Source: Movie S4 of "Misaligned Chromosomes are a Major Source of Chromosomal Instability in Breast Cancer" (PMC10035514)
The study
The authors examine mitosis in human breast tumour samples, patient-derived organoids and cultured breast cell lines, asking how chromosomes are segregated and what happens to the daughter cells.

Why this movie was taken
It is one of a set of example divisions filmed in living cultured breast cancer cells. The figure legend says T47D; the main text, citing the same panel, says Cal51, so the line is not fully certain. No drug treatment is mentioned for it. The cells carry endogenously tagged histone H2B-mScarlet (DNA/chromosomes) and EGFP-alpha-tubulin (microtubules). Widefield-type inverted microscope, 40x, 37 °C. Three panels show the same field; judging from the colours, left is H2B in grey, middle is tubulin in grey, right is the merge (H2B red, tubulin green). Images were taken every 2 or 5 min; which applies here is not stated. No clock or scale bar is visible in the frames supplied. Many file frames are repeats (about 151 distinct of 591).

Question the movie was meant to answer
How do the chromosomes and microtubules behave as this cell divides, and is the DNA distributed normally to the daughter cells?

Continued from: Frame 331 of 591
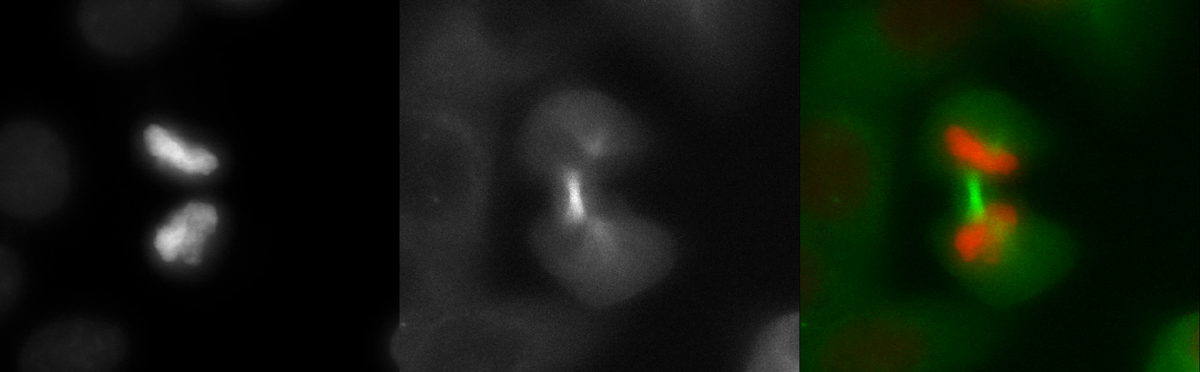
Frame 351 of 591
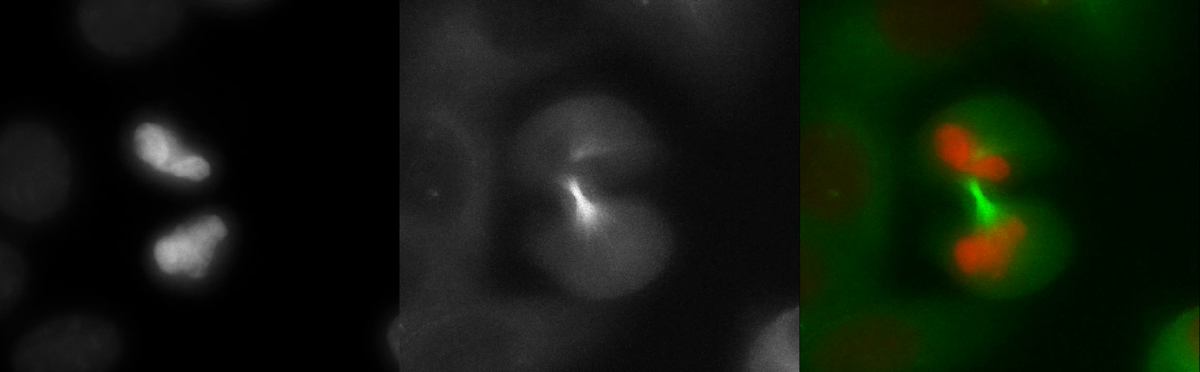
Both daughters are moving further into telophase, gathering their chromosomes into single, smooth-edged masses that are probably being enclosed by new nuclear envelope. In the lower daughter, the dim middle of the H2B-mScarlet mass fills in and its deep notch shallows before the mass turns and becomes more compact, so much of its earlier lobing was probably a curved set seen at an angle. In other human cells, BAF cross-links the chromatin surface so that membrane wraps one nucleus rather than many.

The upper set folds around its own spindle pole. Its EGFP-tubulin aster already sat in the hollow on the set's polar side; over two imaging intervals the bend deepens into two rounded lobes joined by a dimmer waist, and the aster sharpens into a streak running out of it. Pole microtubules probably keep this hollow open, although rotation also exposes it. In other human cells, microtubules that persist as the envelope closes distort nuclear shape, and spastin normally severs them (PMC6286407). The lobes remain connected, so this is not a micronucleus.

The midbody bundle leans further, and its lower end fans into the cytoplasm. No chromatin thread is visible along it, and tubulin exclusion is still not clear enough to show sealed nuclei.

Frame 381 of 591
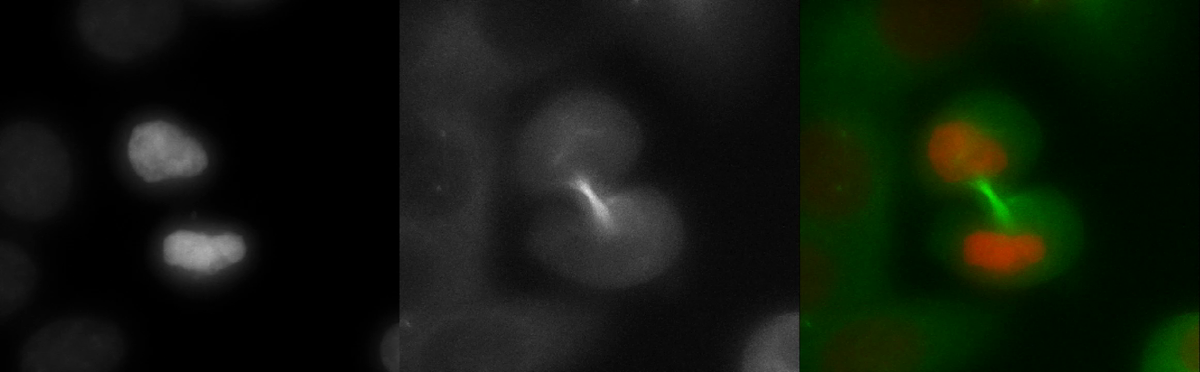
Both daughters are rebuilding single main nuclei, and the upper one is ahead. Its H2B-mScarlet waist fills in steadily and the two lobes merge into a larger, rounder, dimmer mass, as expected when chromatin decondenses and a nucleus swells by import, though rotation toward a face-on view may contribute. The EGFP-tubulin streak from its aster thins to a faint line over the nucleus as the fold disappears, which is compatible with pole microtubules having held the hollow open. The lower nucleus mainly turns and stays denser and slightly lobed.

A very faint separate H2B speck now appears between the nuclei, close to the lower one and near the midbody bundle's lower end; it is present in three successive images and clearest in the last. It lies about where the lower stub of the parted link stood relative to that chromosome set, so a remnant of the link is a reasonable guess; a tiny fragment or micronucleus, or debris, would look the same. Its signal is under 0.1% of one daughter's H2B, where an average chromosome would give about 2%, so it is no whole chromosome in focus.

The midbody bundle's lower fan tightens and then broadens again, without a lasting loss of microtubules. Abscission has not occurred, and nuclear sealing is still unproven.

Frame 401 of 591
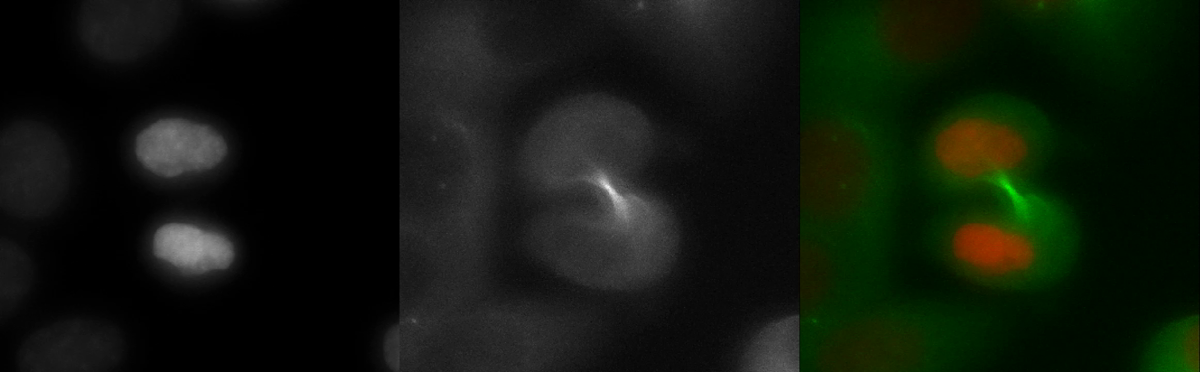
Both daughters keep reforming their nuclei, with the upper one still ahead. Its H2B-mScarlet mass loses its tapered side and becomes a larger, dimmer, smooth-edged oval. This fits continued chromatin decondensation and swelling by nuclear import, and makes rotation alone a weaker explanation. The lower nucleus rounds off slightly and tilts but stays brighter, smaller and shallowly notched, so it may be decondensing later or lie more edge-on. EGFP-tubulin still gives no clear nuclear shadow in either daughter, and the aster streak over the upper nucleus is no longer visible.

The faint H2B speck disappears within one imaging interval. It may have left focus, drifted away or joined the lower nucleus; in a single focal plane, its loss cannot exclude a tiny lasting micronucleus.

The midbody bundle bends and its ends splay into both daughters, with a curved tract running from its upper end along the upper daughter's edge. Its narrow middle remains continuous, and the still-rounded daughters are probably twisting it as they shift. Abscission is not visible, and no histone-bearing thread runs through it.

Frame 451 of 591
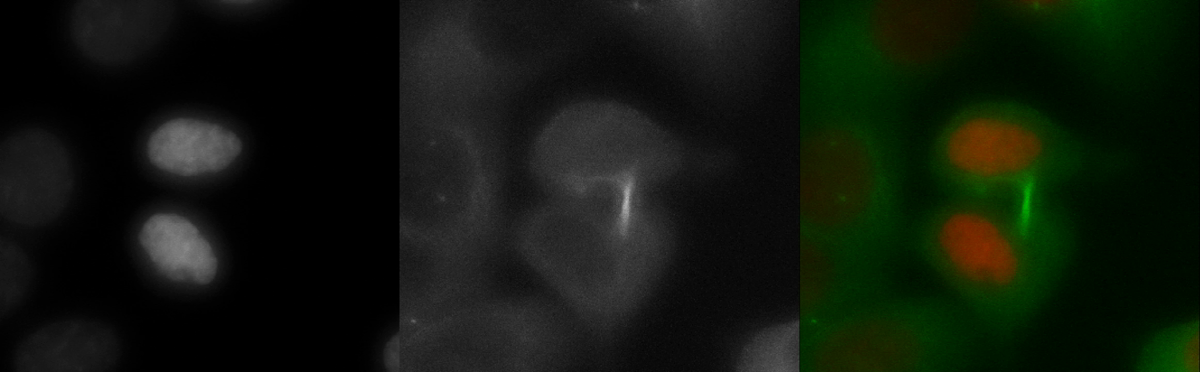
Both daughters are returning to interphase, and the lower nucleus is now catching up. Its H2B-mScarlet signal dims by about a seventh toward that of the upper nucleus while its outline grows by a similar fraction and its notch shallows. Its total signal barely changes, so the histone is spreading rather than bleaching. This fits chromatin decondensation and import-driven swelling, so the earlier lag was probably mostly one of timing. EGFP-tubulin now leaves a faint shadow over the lower nucleus, about a tenth dimmer than its surroundings, the first hint that its envelope excludes tubulin again; the upper daughter shows none.

The daughters also start to respread: the lower one draws out into a blunt point, and the upper one extends a faint process to the side. In other human cells, rebuilt adhesions and Rac-driven actin power this. Their pull probably swings the midbody bundle around and straightens it, while its splayed ends thin. The tract from its upper end now finishes in a small tubulin focus, possibly the upper daughter's centrosome. The bundle remains continuous, so abscission is not evident.

The H2B speck is not visible, and each daughter shows one main nucleus. Something so small could sit out of focus, so a tiny micronucleus stays open.

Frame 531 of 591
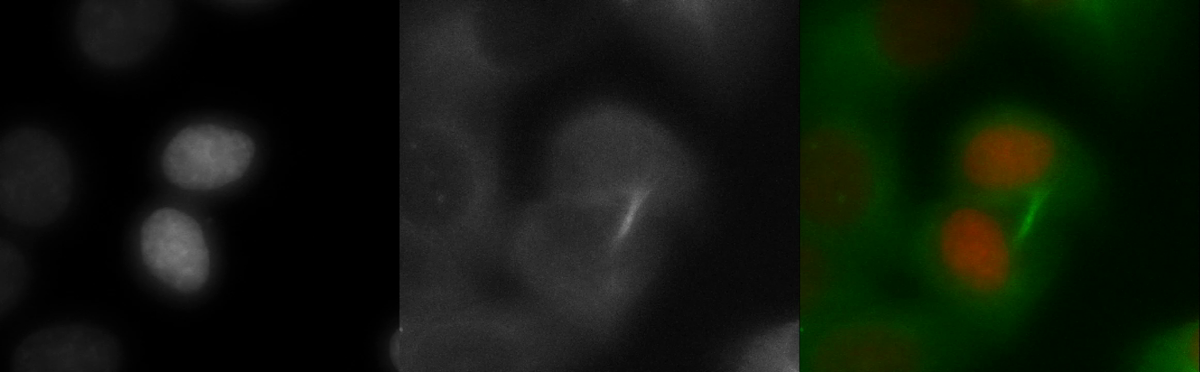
Both daughters settle further into early G1, and their nuclei now look much alike. The lower nucleus loses most of its notch and fills out into a nearly smooth oval, while H2B-mScarlet in both becomes evenly mottled and slightly dimmer as the nuclei enlarge at almost constant total signal. This supports the last note's view that the lower nucleus was only late in decondensing. Its EGFP-tubulin shadow deepens to nearly a fifth below its surroundings before weakening a little, consistent with a working envelope; the upper nucleus still shows none that is convincing.

The daughters press closer and their nuclei draw together, so they are probably flattening and reforming contact rather than crawling apart. The midbody bundle swings with them, thins and dims. The cytoplasmic tubulin signal holds steady, so bleaching is an unlikely cause; bundled microtubules are probably being lost, although focus could contribute. It remains continuous, so abscission is not evident.

A very faint H2B speck appears late beside the lower nucleus, near the midbody bundle, and stays for three successive images. It matches the earlier speck in place and brightness, so it is probably the same object returning to focus. It could be a tiny micronucleus, a remnant of the parted link or debris, but is too dim to be a whole chromosome in focus.

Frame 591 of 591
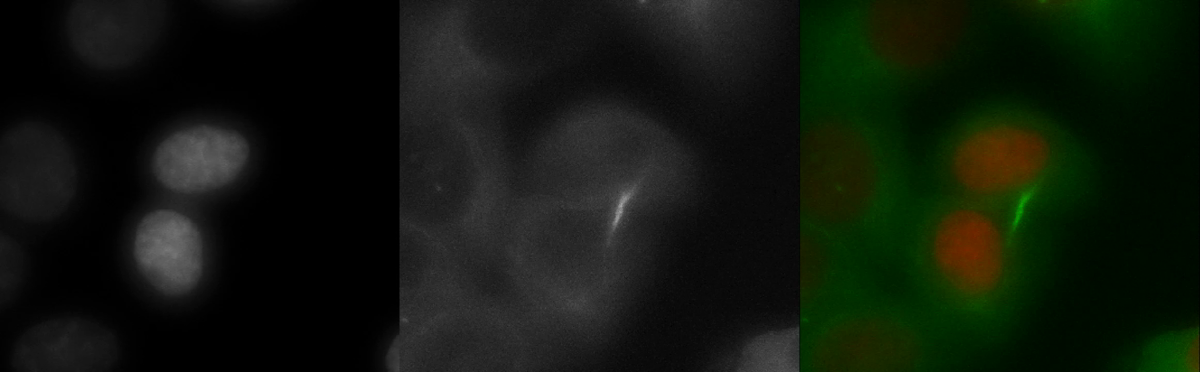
The daughters hold in early G1 with little further change, still linked by their midbody. Both nuclei remain mottled ovals of nearly equal area, the lower one with a faint shallow dent. EGFP-tubulin stays about a tenth dimmer over the lower nucleus, consistent with a working envelope. Over the upper nucleus it is no dimmer than the surrounding cytoplasm; a faint rim shows at times, but exclusion there is unproven, perhaps because cytoplasm in that rounder cell overlies the nucleus.

The midbody bundle sways, kinks and becomes narrower than it was when the nuclei first rounded up. It brightens in the last image, so focus affects its signal, but the longer thinning probably reflects real microtubule loss. It stays continuous, and abscission is not seen. In other human cells, ESCRT-III makes that final cut, often long after furrowing.

The H2B speck disappears again within one imaging interval, leaving its identity unresolved. The movie ends with two nuclei whose total H2B signals differ by only about 3%, and no evident whole-chromosome micronucleus, despite a lopsided early spindle and a transient bridge-like link in anaphase. One chromosome would shift that balance by only a few per cent, within what widefield focus can produce, so a small missegregation, or hidden DNA damage, cannot be excluded.

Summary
A breast cancer cell copies its genome, then uses microtubules to sort sister chromatids into two daughters. Here its centrosomes separate during prophase (to frame 77), but the nuclear envelope opens by frame 81 with both poles still on one side of the chromatin. The spindle therefore forms lopsided and bent (frames 91–131), becoming symmetric by frame 151, probably as microtubules capture chromosomes on its sparse side. The plate tightens and loosens until anaphase, which probably begins by frame 261 and is plain at 271. The furrow then squeezes the central spindle into a midbody (frames 281–321), while a chromatin link thins and parts. The daughters' nuclei re-form and decondense (frames 331–531), and thinning midbody microtubules still join the daughters at frame 591.

No clock is visible and the interval is unstated. A new image appears every 10 file frames, so envelope breakdown to visible anaphase took 19 intervals: about 38 min at 2-min sampling or 95 min at 5-min sampling. The whole movie spans about 2 or 5 h.

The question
The movie answers this partly. It clearly shows a lopsided spindle becoming bipolar (frames 81–151), H2B-mScarlet separating into two sets (frames 271–281), and two similar main nuclei whose total H2B differs by only about 3% (frame 591). Grossly, therefore, the DNA was shared normally.

Finer accuracy is unproven. Strands trailed in anaphase, and a thread spanned the furrow before losing visible continuity (frames 281–321). A very faint speck beside one nucleus, under 0.1% of a daughter's H2B, came and went (frames 361–381 and 511–531), so a tiny micronucleus is not excluded. No whole lagging chromosome or obvious micronucleus was seen, but one chromosome is only about 2% of a daughter's DNA, and one widefield view cannot resolve that. One cell says nothing about frequency.

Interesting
1. The spindle starts on one side of the chromosomes (frames 81–131). Incomplete centrosome separation at envelope breakdown raises missegregation in other cells (PMC8014196). However, the study's normal-division example also starts one-sided and took longer, about 25 intervals, so neither the asymmetry nor the loosening plate shows a checkpoint delay here. The asymmetry is fairly certain; its link to the anaphase thread is a guess. Z-stacks with labelled kinetochores and Mad2, comparing cells by pole separation at breakdown, would test it.

2. The anaphase thread parts and a faint speck later appears beside the lower nucleus, near where the lower stub of the thread had been (frames 301–531). The speck could be a broken bridge remnant, but debris remains possible, and the thread could have been two long arms touching. Confidence in a true bridge is moderate, and in the connection low. Imaging PICH, lamin and 53BP1, then fixing this same cell for centromere FISH, would help.

3. One re-forming nucleus folds around the aster at its old spindle pole, then smooths as the aster fades (frames 331–391). Pole microtubules may shape nuclei until they are severed as envelopes seal; in other human cells, persisting microtubules distort the nucleus (PMC6286407). Confidence is moderate, because chromosome sets also curve around asters in the study's lagging-chromosome example, but rotation contributes. Three-dimensional imaging with an envelope marker and brief telophase nocodazole treatment would test this.

